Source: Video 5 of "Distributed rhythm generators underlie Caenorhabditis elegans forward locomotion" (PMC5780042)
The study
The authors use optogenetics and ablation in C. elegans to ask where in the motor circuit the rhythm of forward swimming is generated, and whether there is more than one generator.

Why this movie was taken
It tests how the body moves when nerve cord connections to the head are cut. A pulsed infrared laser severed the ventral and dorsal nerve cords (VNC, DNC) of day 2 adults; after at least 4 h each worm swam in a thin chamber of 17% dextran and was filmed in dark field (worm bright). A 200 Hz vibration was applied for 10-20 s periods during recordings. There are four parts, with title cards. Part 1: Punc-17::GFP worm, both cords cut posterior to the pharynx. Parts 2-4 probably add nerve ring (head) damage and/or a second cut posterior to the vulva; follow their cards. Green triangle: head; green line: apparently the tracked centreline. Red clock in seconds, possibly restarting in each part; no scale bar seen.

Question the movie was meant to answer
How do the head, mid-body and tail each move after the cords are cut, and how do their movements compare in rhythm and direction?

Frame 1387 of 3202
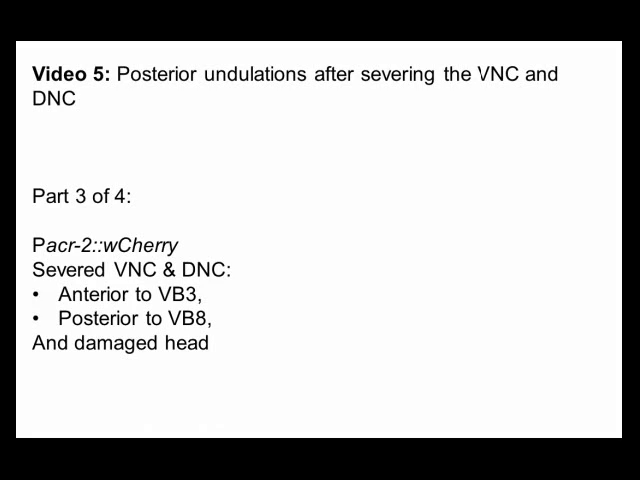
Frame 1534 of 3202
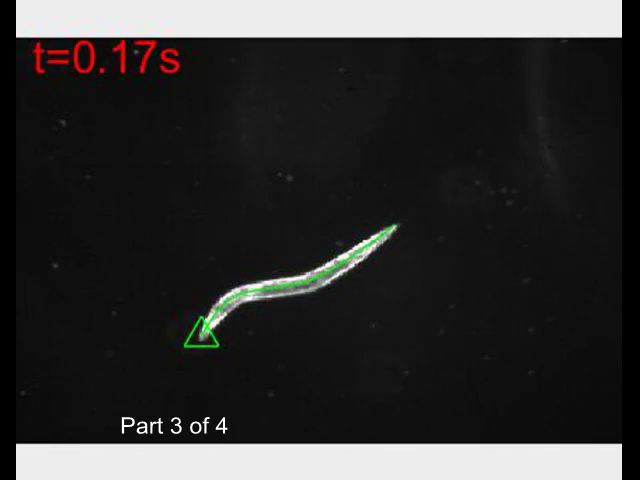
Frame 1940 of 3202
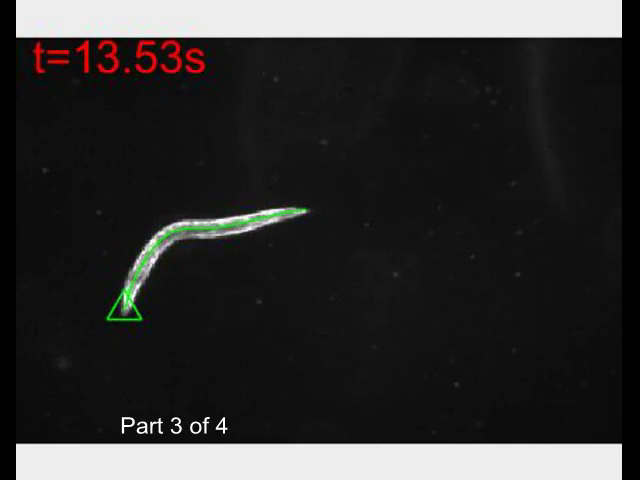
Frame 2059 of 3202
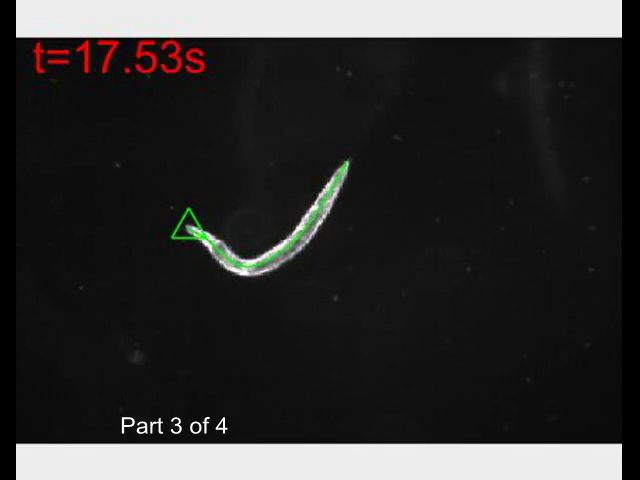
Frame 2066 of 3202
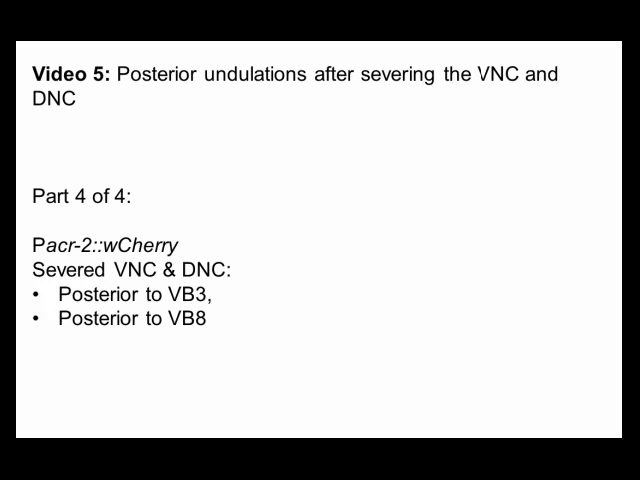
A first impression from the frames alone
The isolated tail beats about twice as fast as the isolated middle, with shorter bends. Seen: from about 2.8 to 12.8 s the tail alternates about 1.1–1.4 times a second, while the middle alternates at about 0.6 Hz. The tail keeps beating when the middle is nearly steady (8.4–9.2 s). Single postures fit this: at 3.73 and 9.93 s one large anterior bend coexists with small, closely spaced bends behind it. Established: in the intact worm the body shares one tempo, usually seen as led from the front. Inference: tail B/D circuits may have a higher natural tempo that cord coupling normally slows. A thinner, lighter tail with less drag could also beat faster under the same neural drive, so tempo and wavelength may have a mechanical cause.

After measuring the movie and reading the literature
Cut-off worm tail beats faster than its middle
In one worm whose nerve cords were cut in two places, the tail wriggles about twice as fast as the isolated middle; the paper already reports this, and the tail's bends are not shorter as the first reader thought.

Worms swim by passing bends from head to tail at one shared tempo. In part 3 both nerve cords were cut in front of VB3 and behind VB8 and the head was burned, leaving a middle and a tail without cord connections. The first reader saw the tail beat about twice as fast as the middle, with shorter bends. Why it might do so is untested here: nothing in the movie removes fluid drag.

The tempo claim holds in this worm, 1 of 2 double-cut worms filmed. I re-tracked every kept frame. From 2.7 to 12.8 s the middle runs near 0.5 Hz and the tail near 1.0-1.2 Hz; at the paper's own coordinates both 5 s halves agree (0.56 v 1.20, 0.45 v 1.31 Hz). Outside this bout the tail is nearly still. The second double-cut worm, part 4, does not show it (0.38 v 0.54 Hz overall).

The 'shorter bends' claim fails. Wavelength is 1.00 body length in the middle and 0.95-1.08 in the tail; the same method recovers short tail wavelengths in synthetic worms. Tail bends are weaker and travel faster. I found no tight phase locking of tail to middle, but loose locking could be missed.

In other movies, Video 2 shows tails faster than heads when the neck or mid-body is disabled, most clearly in part 1, where a shared 1.55 Hz splits into 0.57 and 2.34; two parts are short and noisy. Video 6 shows a single-cut worm with equal tempos.

The paper already reports the finding. Its text says 'higher frequency oscillations posterior to the second cut' and cites this video. Figure 6C appears, by eye, to be this bout, Figure 6E gives the statistics, Figure 7 moves the cut along the cord, and Figure 9 draws two cord oscillators split near VB8.

The reader's inference that coupling normally slows the tail needs a correction. By eye from Figure 6E, the double-cut tail (about 1.0 Hz) is not faster than in mock worms (about 1.15); the middle has slowed from about 1.1 to 0.4 Hz. A released tail is seen instead after a single cut with head damage and under neck inhibition. Lighter drag on a short tail is not excluded.

Verdict: the tempo gap is real in this worm and published; the shorter-bend claim is wrong; the similar wavelength is a one-worm side note.

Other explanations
1. Mechanical load: a short thin tail meets less drag, so a proprioceptive oscillator there runs faster. For: tempo falls with load; a viscosity boundary gave 2FU in 6 of 41 worms. Against as sole cause: mock body and tail share one tempo. Not excluded. About 35% as a substantial contributor (can overlap with the main explanation).

2. Damage or low drive slows the middle while the tail stays near its usual tempo. For: cut C middle about 0.4 v mock 1.1 Hz, tail 1.0 v 1.15. Against as a general account: tails speed up in cut B and under reversible neck inhibition. About 50% as a contributor here.

3. Tail driven passively by middle or head. Against: tail beats while the middle is held bent; no tight 1:1-1:3 locking. For: loose coupling would be missed (power 39%), and the head, poorly tracked under the triangle, counts about 1.0 Hz. About 7%.

4. Tracking or sampling artefact. Against: checks, and synthetic recovery. Under 2%.

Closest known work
PMC5780042 (opened, the source): same condition, apparently the same bout, same comparison and conclusion. Left as mine: segment wavelength and the locking test, in one worm.

PMC7930337 (opened, passages only): nearest other paper opened; a model with a chain of cord pattern generators reproducing posterior rhythm during anterior paralysis. No cut-worm measurement in those passages.

PMC8560089 (not opened; abstract opening): relaxation-oscillator model from head-muscle inhibition.

PMC6145852 (not opened; abstract opening): model of a possible cord pattern generator.

Xu et al. 2018 (cited in PMC7930337) was not found by search; a lead only.

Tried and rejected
Shorter tail wavelength: rejected (synthetic control passes). Rough lag sums that hinted at a longer tail wavelength were replaced by the phase gradient. Tight locking of tail to middle: not detected; loose locking untestable on this record. Repeat in part 4: not found; my earlier reading of its 0.70 v 0.21 Hz peaks as a faster tail is withdrawn. Tail tempos of parts 1-2: unusable, peaks at the 2.5 Hz Nyquist limit. Video 6 part 2 could not be segmented (94% bad); part 3 low amplitude. Video 2 frequencies assume 10 samples per second from its clock.

